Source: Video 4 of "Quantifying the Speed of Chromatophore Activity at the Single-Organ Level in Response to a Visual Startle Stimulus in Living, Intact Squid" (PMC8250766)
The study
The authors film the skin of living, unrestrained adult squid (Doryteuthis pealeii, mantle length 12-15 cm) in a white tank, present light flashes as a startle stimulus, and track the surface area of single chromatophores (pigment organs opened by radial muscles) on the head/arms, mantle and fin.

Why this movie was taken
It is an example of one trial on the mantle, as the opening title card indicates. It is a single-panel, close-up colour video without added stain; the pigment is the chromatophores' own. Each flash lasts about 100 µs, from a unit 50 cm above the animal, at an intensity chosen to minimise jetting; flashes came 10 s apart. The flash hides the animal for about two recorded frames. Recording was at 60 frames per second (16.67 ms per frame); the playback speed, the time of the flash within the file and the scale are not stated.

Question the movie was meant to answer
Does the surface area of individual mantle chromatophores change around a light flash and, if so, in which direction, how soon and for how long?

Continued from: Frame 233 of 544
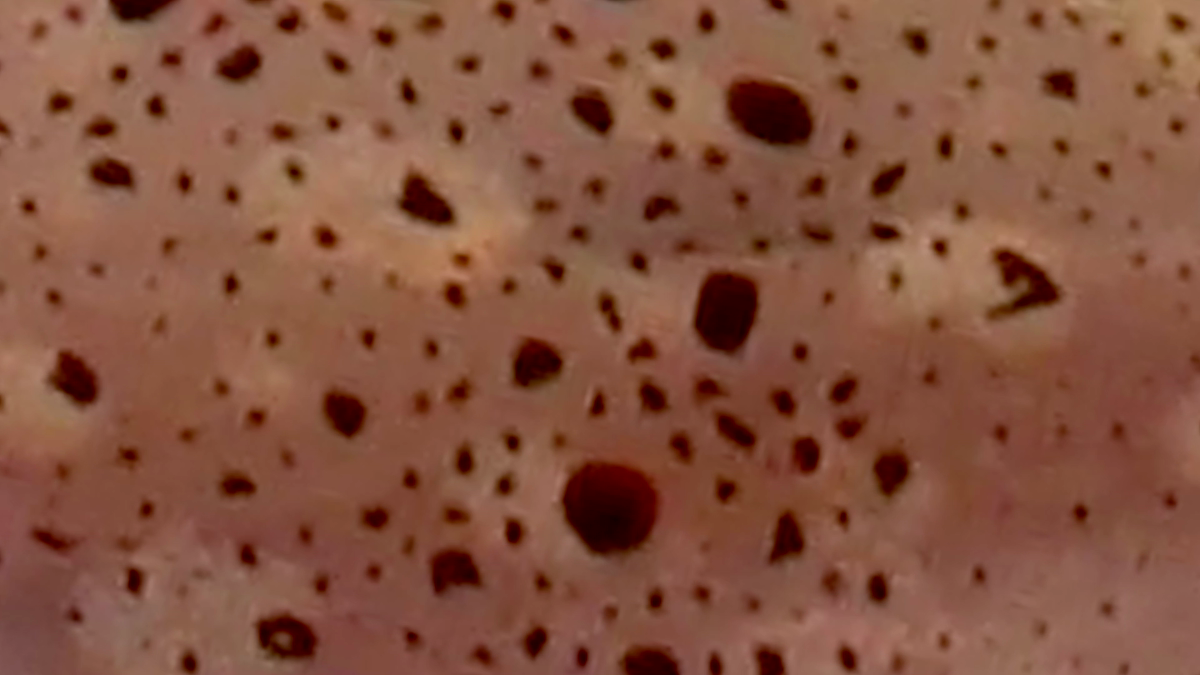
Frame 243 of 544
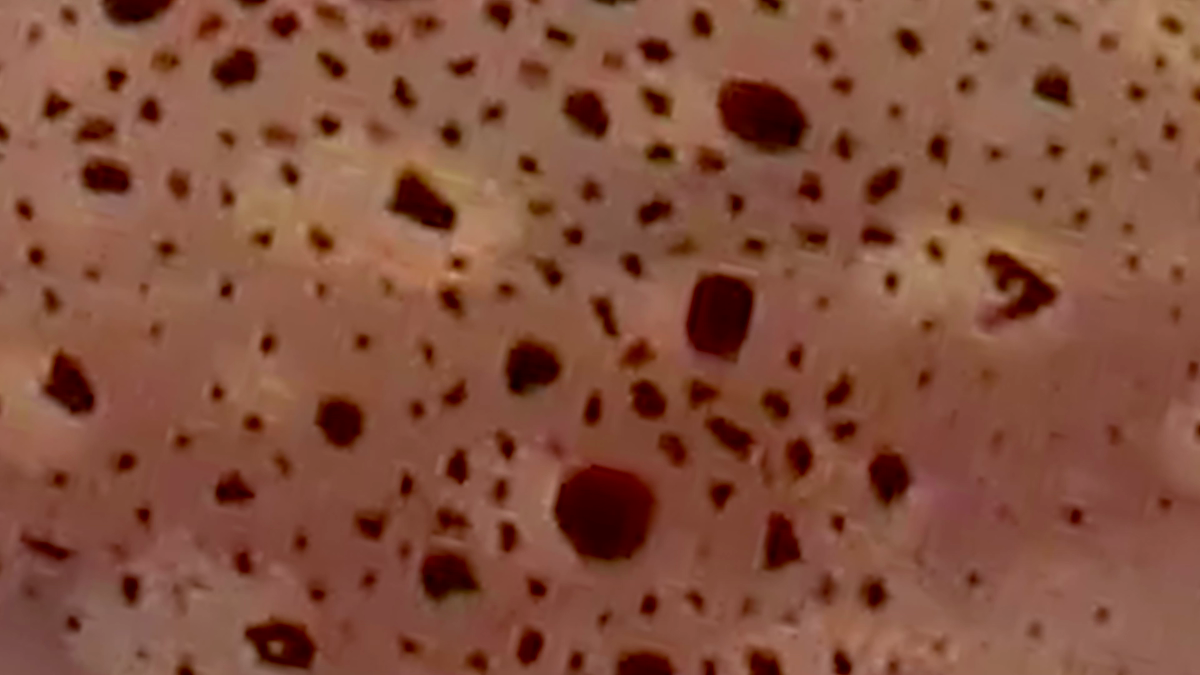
The larger mantle chromatophores are still reopening, but the gain is tapering. The biggest and middle discs add about a tenth in area, mostly in the new image at frame 237, while the organ left of centre and the round one beyond it add about a quarter. Spacing between organs holds as the patch drifts. Radial-muscle pull and sac recoil are probably approaching balance.

The levels at which organs settle differ. The discs stop close to the area they had just after the flash, but the round organ farther left, the wedge in the pale patch and the hollow-looking organ at lower left had already passed theirs and widen further. A single shared drive returning to its old value should bring every organ back to its own start, so this mixture favours some motor units being driven harder than before.

Many small organs in the upper skin also look broader and darker, but most of that gain appears abruptly at frame 241, when the image detail is refreshed. Their late recovery, and some of their earlier shrinkage, could therefore be partly compression. The large discs changed before that point, so their reopening stands.

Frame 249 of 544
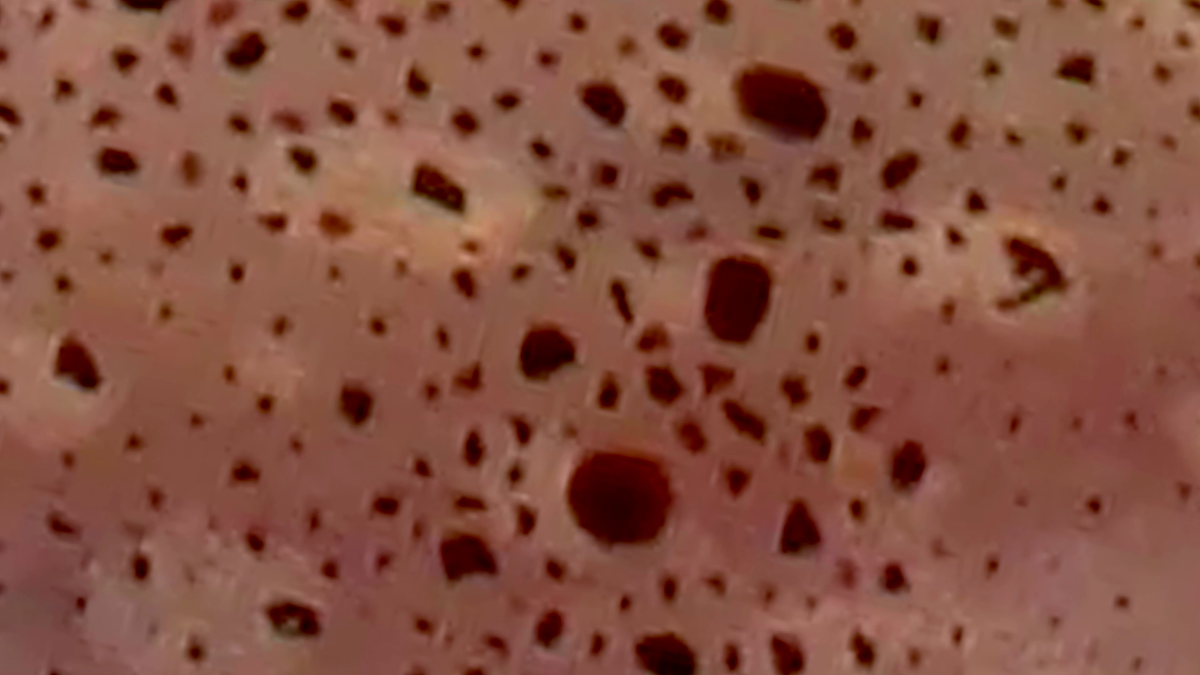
The mantle chromatophores show no response of their own here: the flash image returns at frames 245-248, the clip restarts, and frame 249 repeats frames 153 and 201. The round organ farther left and the hollow-looking organ at lower left fall to about half their area, and the wedge in the pale patch loses more than a third, only because the end of the response gives way to its beginning. The biggest, middle and upper discs differ by less than 5%, as they finished near where they began.

The clip opens on the flash itself, so it shows whether organs change afterwards but not whether they were already changing. This matters because squid chromatophores are rarely still. In another squid, expanded organs fluctuate in size at various frequencies even under a steady pattern, and the fluctuations stop when the nerves are cut (PMC3069962). A fall in drive that began before the flash, or one swing of such activity, could therefore resemble a startle. The large number of organs shrinking together soon after the flash favours a triggered change, but one trial cannot settle it.

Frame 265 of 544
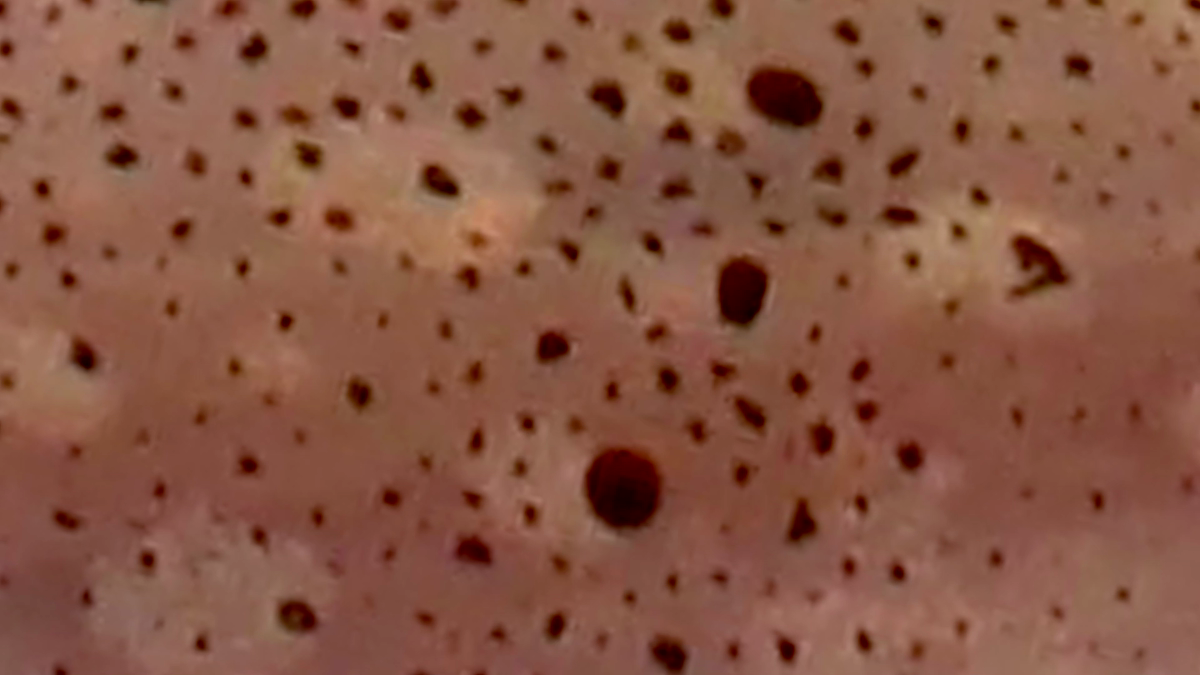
The mantle chromatophores retract in the fourth showing of the clip, as their radial muscles probably lose tension and the elastic sacs recoil. The biggest disc loses 36% of its area, the middle disc 42%, the upper disc about 28% and the organ left of centre two thirds, while spacing between organs holds. Loss begins at frame 253 and is steepest into frame 261; the middle and upper discs are then already near their lowest, and the biggest reaches its lowest at frame 265. Several reddish organs in the upper skin barely change.

The fall looks like withdrawal of excitation, since chromatophores have no muscle that closes them. Where the drive is cut is not visible. In other squid work summarised in PMC3069962, fast stimulation of the brain lobe containing chromatophore motor neurons could inhibit expansion, whereas stimulating the motor axons in the mantle nerve did not. Central inhibition of these motor neurons by the visual system is therefore a reasonable guess here. A brief gap in their excitation would look the same in pigment area.

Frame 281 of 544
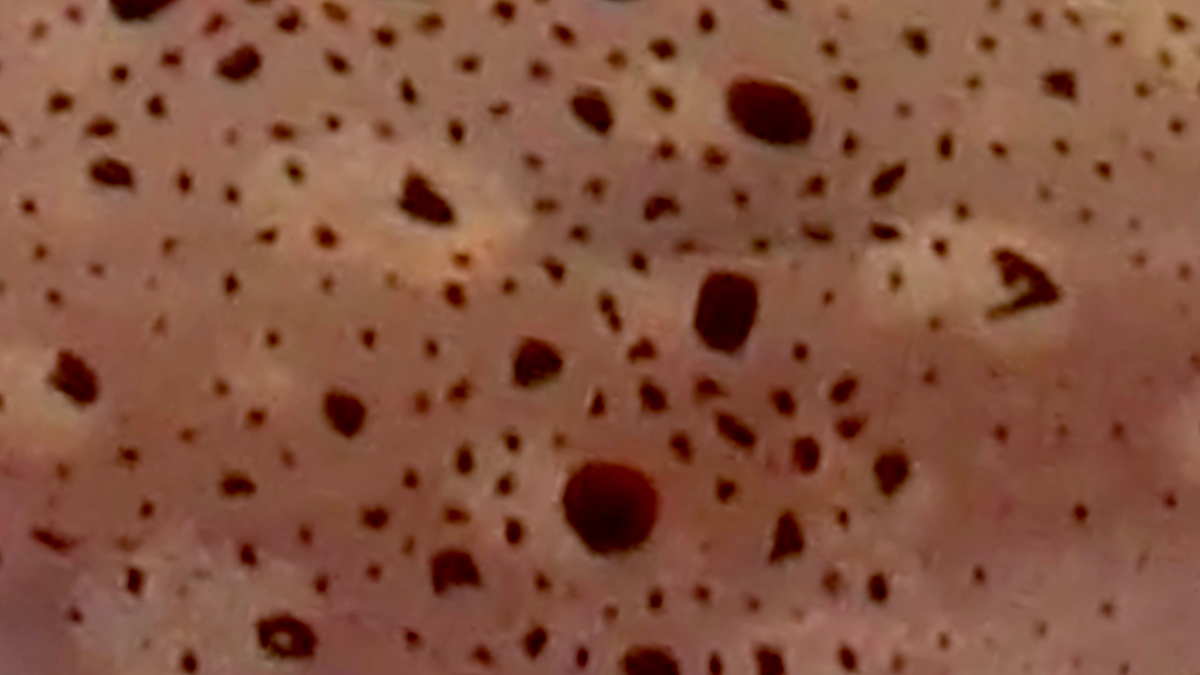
The larger mantle chromatophores are reopening after the low point at frame 265, as their radial muscles probably regain tension and stretch the elastic sacs. The biggest disc gains 40% in area and the middle disc over 50%; the organ left of centre and the wedge in the pale patch more than double, and the round organ beyond it grows nearly fourfold. Spacing between organs holds. Growth shows by frame 270 and has not stopped by frame 281.

Many small organs in the upper skin again stay as dots or shrink while bigger neighbours spread. These are the same images as in the earlier showings, so the agreement is not independent evidence for separate motor units.

The growth comes in four steps separated by repeated images. If each step is one recorded frame, this much reopening took about 70 ms, a speed that fits direct neural control of muscle; expansion in this species has been put at roughly 125 ms (PMC6397165). On the same assumption reopening starts about 100 ms after the flash, so the interruption of drive would have been brief.

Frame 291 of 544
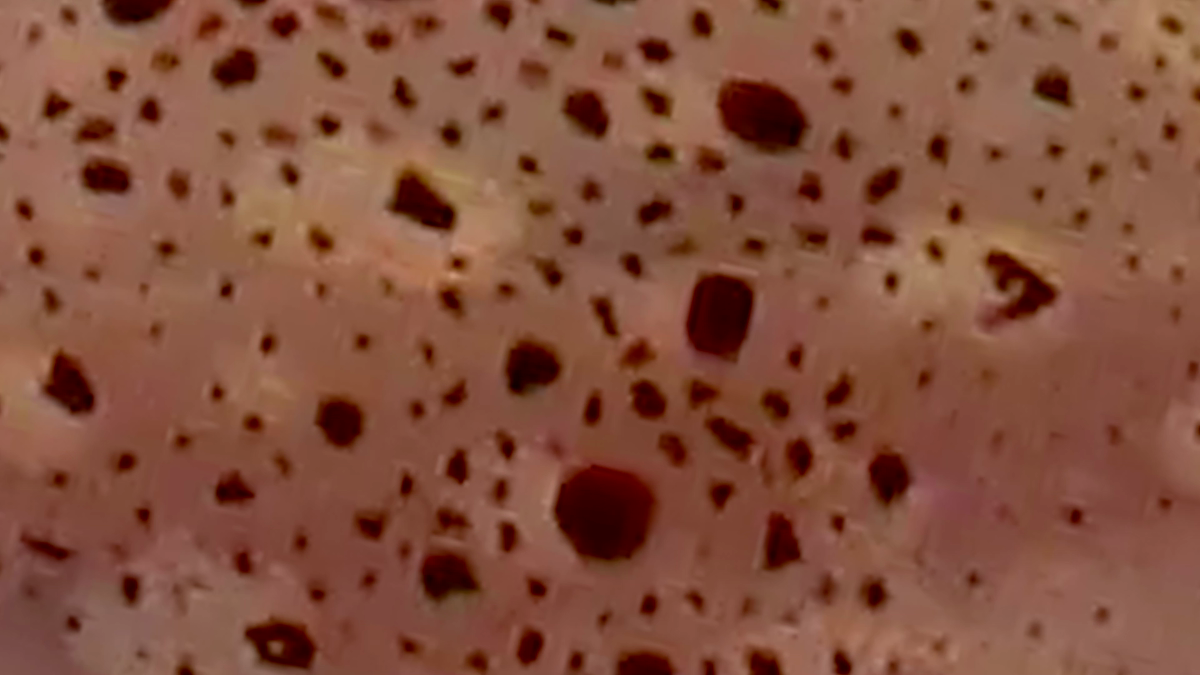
The larger mantle chromatophores are finishing their reopening in the fourth showing, and the gain is slowing. The biggest and middle discs add about a tenth in area and the organ left of centre about a quarter, mostly in the step at frame 285, while spacing between organs holds. Radial-muscle shortening is probably nearing balance with the stretched sac's recoil, though motor drive simply levelling off would look the same. The pigment areas cannot separate the two.

Many small upper-skin organs look broader only from frame 289, when the image sharpens, so I do not count this as late recruitment. The taper falls 48 frames after its counterpart in the previous showing, as a replayed clip requires, so this slowing is not a new measurement of how the muscles behave. The clip ends here, about 180 ms after the flash if each image is one recorded frame. The big discs have levelled off, but organs such as the round one to the right of the biggest disc are still widening, so the full length of the response is not shown.

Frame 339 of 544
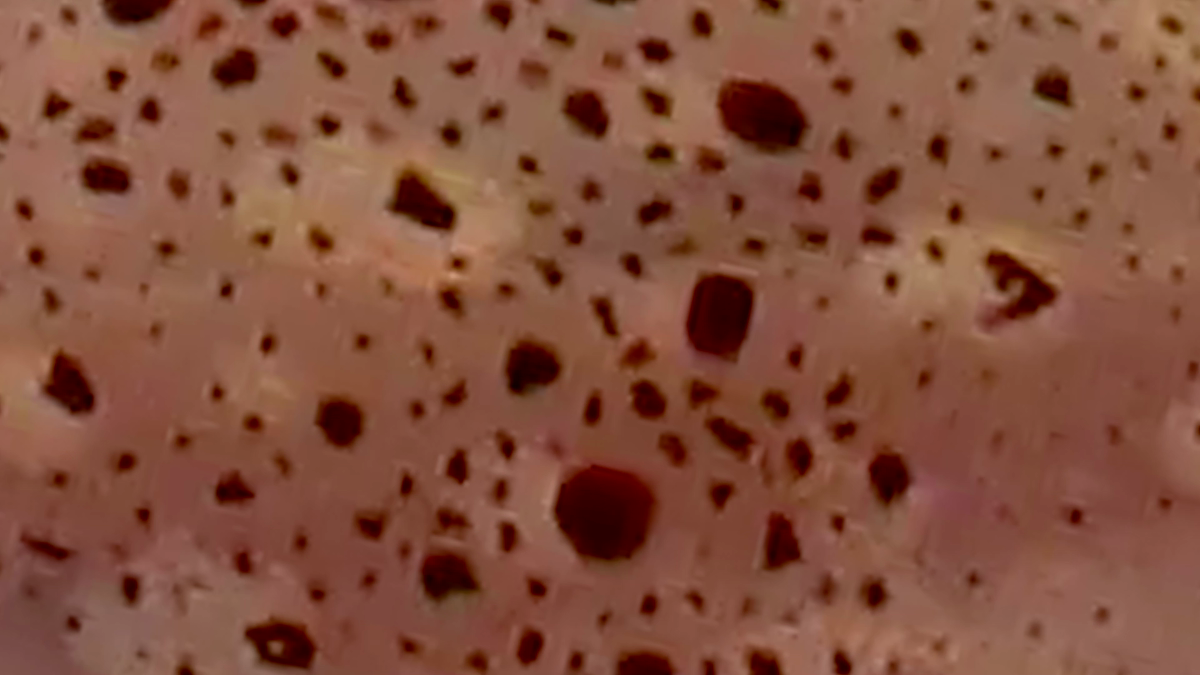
The mantle chromatophores go through the whole response once more between these two moments, which look alike only because both are the end of the clip. The flash image comes at frames 293-296; organs begin losing area at frame 301, are smallest at about frames 313-316, and the discs have reopened by frame 339. Every image matches its counterpart 48 frames earlier exactly. Living skin would not repeat itself so closely, because radial-muscle tension fluctuates from organ to organ and the animal drifts.

All five showings therefore count as one sample: a shared loss of pigment area soon after a flash, probably through falling motor drive and sac recoil, followed by reopening. They say nothing about rhythmic drive, habituation to repeated flashes, or whether the same organs would lead again. Differences between organs within the one pass still stand.

Timing from the flash can be read in recorded images. If each lasts 16.67 ms, the first losses come about 30 ms after the flash and the low point about 80 ms after it. A startle is the most plausible cause, although without earlier skin or a trial without a flash it remains an inference.

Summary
Radial muscles, driven by the brain's motor neurons, hold each elastic pigment sac open; when their tension falls, the sac recoils. The movie plays one such event five times, with identical images: after the title (frames 1-100), the flash appears at frames 101-104, 149-152, 197-200, 245-248 and 293-296, each followed by the same eleven skin images, each held four frames. Frames 341-544 are black.

Within a pass (using 245-292), large chromatophores are already expanded in the flash image, where they show as pale outlines, and remain so at 249. Loss begins in some organs at 253, spreads by 261 and is deepest at about 265-268. Reopening starts at 269 and is nearly complete for the largest at 285-292. Many small upper-skin organs lag. Spacing between organs holds within about 1%, so the skin did not stretch. The likely process is a brief fall in motor drive, elastic recoil, then renewed muscle pull.

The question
Largely, for this one trial. After the flash most mantle chromatophores retract: the biggest disc loses 36% of its area, the middle disc 42%, the organ left of centre 67%, and about 115 tracked organs 38% of their summed area, while some small reddish organs barely change. If each image is one recorded 16.67 ms frame, loss appears about 33 ms after the flash image, the low point comes near 80 ms, and summed area has returned by about 180 ms, when the clip ends. Those times are provisional, because the flash is said to hide about two recorded frames and only one is shown. The flash image gives a starting area, but no earlier skin shows whether the organs were steady, and the replays add no replication. Direction is not fixed: in two other videos of this study the flash is followed by chromatophore expansion. A startle cause is plausible, not proven.

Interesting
1. Some organs end larger than they began: the round organ farther left nearly doubles and the wedge in the pale patch gains 60%, although the big discs only recover. Motor drive may rebound after the dip, or the expansion seen in other trials may be starting in some motor units. Confident of the growth, unsure of the cause; test with longer recordings, pre-flash baselines and motor nerve recordings.

2. Organs differ in order and depth. The round organ right of the biggest disc has lost about 30% one image before most others move, and mid-sized organs typically lose about half their area, more than the biggest disc. Motor units, colour classes or sac stiffness may differ. Fairly sure for large and mid-sized organs, less so for small ones, which compression blurs; test by sorting tracked organs by colour and starting size in uncompressed footage, then stimulating single motor axons.

3. The biggest discs stop well short of dots and reopen somewhat more slowly than they shrink. In another squid, spontaneous small oscillations instead expand within about 33 ms and retract over about 100 ms (PMC3069962), so this dip does not look like one of those twitches. Drive may pause too briefly for full recoil, or residual muscle tone may hold the sac. Confident of the partial loss, tentative about mechanism; test with faster filming and by comparing the low point with area after denervation or glutamate-receptor block.

